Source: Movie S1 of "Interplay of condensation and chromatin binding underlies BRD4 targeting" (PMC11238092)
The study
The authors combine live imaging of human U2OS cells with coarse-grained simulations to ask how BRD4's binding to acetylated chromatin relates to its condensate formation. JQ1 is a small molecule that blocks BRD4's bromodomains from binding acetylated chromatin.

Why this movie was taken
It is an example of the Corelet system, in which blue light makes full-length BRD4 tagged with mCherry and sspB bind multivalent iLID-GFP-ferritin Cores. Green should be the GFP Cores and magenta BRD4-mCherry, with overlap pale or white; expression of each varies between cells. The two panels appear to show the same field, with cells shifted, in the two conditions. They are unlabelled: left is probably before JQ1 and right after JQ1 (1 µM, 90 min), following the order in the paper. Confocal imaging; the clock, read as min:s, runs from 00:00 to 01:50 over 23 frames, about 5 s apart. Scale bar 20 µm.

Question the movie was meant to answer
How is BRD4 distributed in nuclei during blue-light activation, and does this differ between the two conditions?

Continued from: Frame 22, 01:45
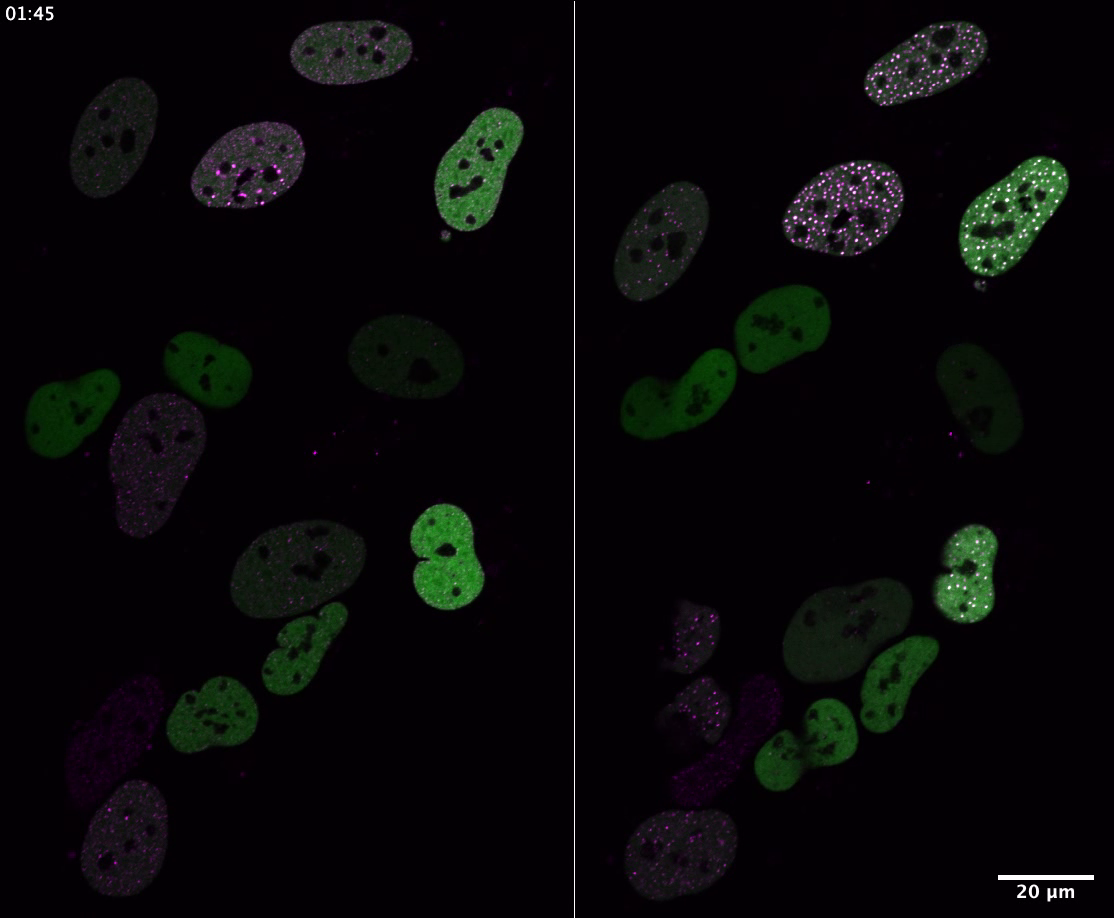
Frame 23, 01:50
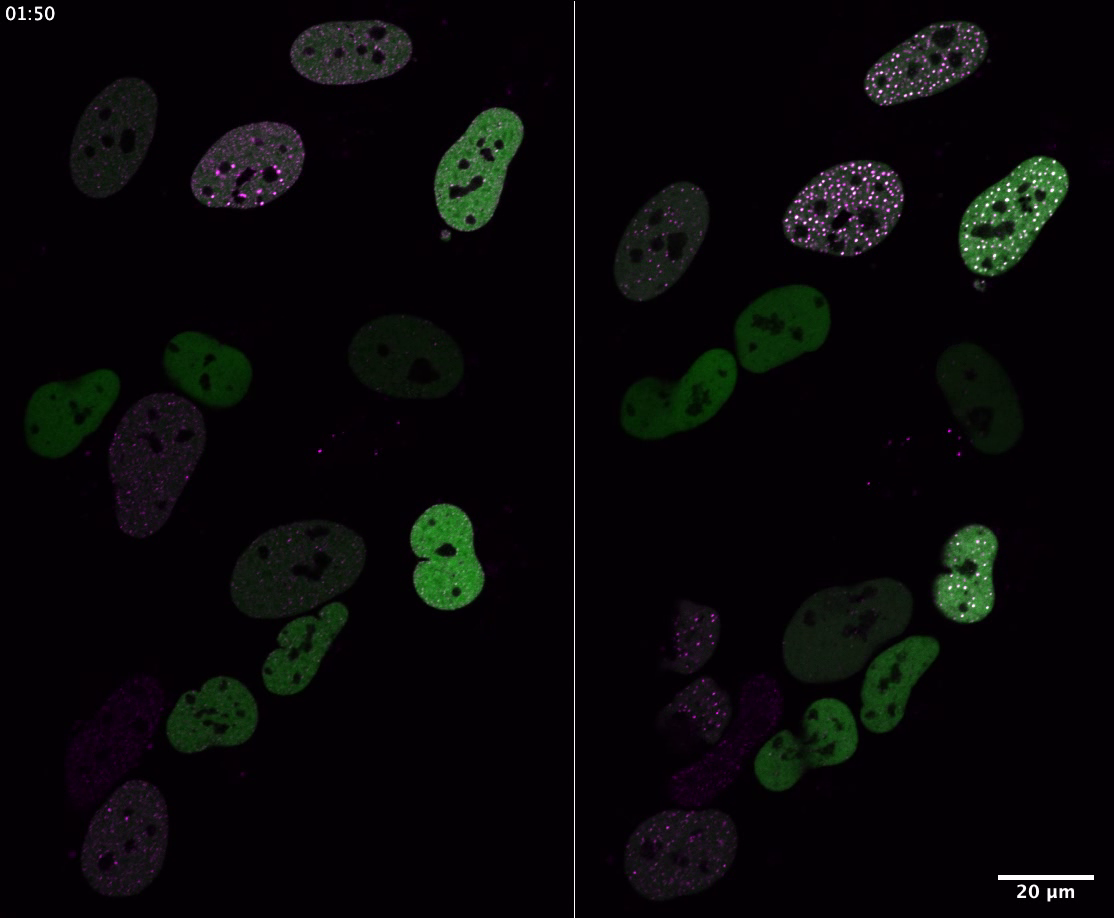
The BRD4-Core condensates after JQ1 end the recording almost unchanged over these 5 s: puncta in the responding nuclei keep their positions, and Core-rich, BRD4-poor nuclei stay smooth. Before JQ1, BRD4 keeps its perinucleolar foci and fine speckle. The clearest change is among mCherry specks outside nuclei, where several more stand out beside the dimmest Core-containing nucleus; they may be vesicles entering the focal plane or mCherry still gathering there.

Over 110 s of light, then, the presumed JQ1 condition turns nearly smooth BRD4 into bright condensates wherever BRD4 is ample, and into small BRD4-dominated puncta where BRD4 is modest and Cores are few. Their BRD4-rich untreated counterparts gain only 10 to 20% in fine texture, while untreated nuclei with less BRD4 gain sparse specks. The simplest reading is that binding to acetylated chromatin keeps much BRD4 dispersed and unavailable for Core-driven condensation into large bodies, while supporting small assemblies on chromatin. Panel order is inferred, however, and higher BRD4-mCherry in some nuclei after JQ1 could contribute.

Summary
BRD4's bromodomains anchor it to acetylated chromatin, while its disordered tail favours self-association. Blue light lets ferritin Cores gather BRD4 into multivalent clusters, so these two interactions can compete.

At 00:00 Cores are diffuse and excluded from nucleoli. In the presumed untreated panel, one BRD4-rich nucleus already holds foci beside nucleoli and most others are finely speckled. Light then adds 10 to 20% to this texture in BRD4-rich nuclei and about 30 to 50% in several with less BRD4.

After presumed JQ1, BRD4 starts nearly smooth, and three BRD4-rich nuclei form puncta within 5 s. By 00:30 BRD4 between the puncta of the richest has fallen by about a third. Fusions are visible from 00:35 to 00:45, and between 01:00 and 01:15 several puncta in the lobed Core-rich nucleus merge into one. Puncta in the BRD4-rich and uppermost nuclei fall in number by about 10 to 20% from their peak by 01:50 and keep brightening: slow coarsening rather than a plateau. Comparable Corelets in U2OS cells nucleate during the first minute, then coarsen slowly (PMC12254321).

Nuclei with modest BRD4 respond in order of Core content: the two small nuclei and the lowest one, with few Cores, gain puncta from 00:15, the dim one with about twice the Cores only from 00:30 to 01:45. Core-filled, BRD4-poor nuclei stay smooth, so Cores alone do not condense. Chromatin probably restrains condensate growth.

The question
Before presumed JQ1, BRD4 is finely speckled or mottled, with larger perinucleolar foci in one nucleus, and light strengthens this modestly. After JQ1, BRD4 goes from nearly smooth to bright, separate puncta that hold Cores where both are ample. The contrast in BRD4 texture rises two- to threefold there, in nuclei whose untreated counterparts barely change. The difference is clear in the matched BRD4-rich, uppermost and Core-rich nuclei at 00:30 and persists to 01:50; 00:00 shows that these puncta were not already present.

The movie answers the distribution question clearly for these cells, but only partly explains the cause. Panel order is inferred, BRD4-mCherry looks about 15 to 35% higher in some nuclei after JQ1, there is no vehicle or repeat-illumination control, and chromatin binding is not measured.

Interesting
1. Perinucleolar BRD4 foci largely vanish after JQ1, and the new puncta show no preference for those sites. The old foci gain only slight Core signal in light. They may depend on acetylated perinucleolar chromatin. The loss is clear in one nucleus; the cause is a guess. Test: image before and after JQ1 in the dark with histone-acetylation and nucleolar markers, adding a bromodomain-dead BRD4.

2. JQ1 seems to act in opposite ways. In two dim nuclei with the same BRD4 in both recordings, light adds specks before JQ1 (about 8 to 45 in the larger) but almost none after; richer nuclei do the reverse. Chromatin may seed small assemblies where BRD4 is scarce and disperse BRD4 where it is ample. BRD4 per Core may set who responds after JQ1. Moderately sure of the pattern, though focus could contribute. Test: z-stacks with calibrated BRD4 and Core concentrations, mapping the threshold with and without JQ1.

3. Extranuclear mCherry specks beside the dimmest Core-containing nucleus are absent at 00:00 and brighten progressively in both recordings. A nucleus with almost no Core signal also gains specks. Recurrence with each illumination suggests light-driven assembly, possibly with very few Cores or none; moving vesicles remain possible for the extranuclear specks. Low confidence. Test: lysosomal markers, Core-free cells and a no-blue-light control.

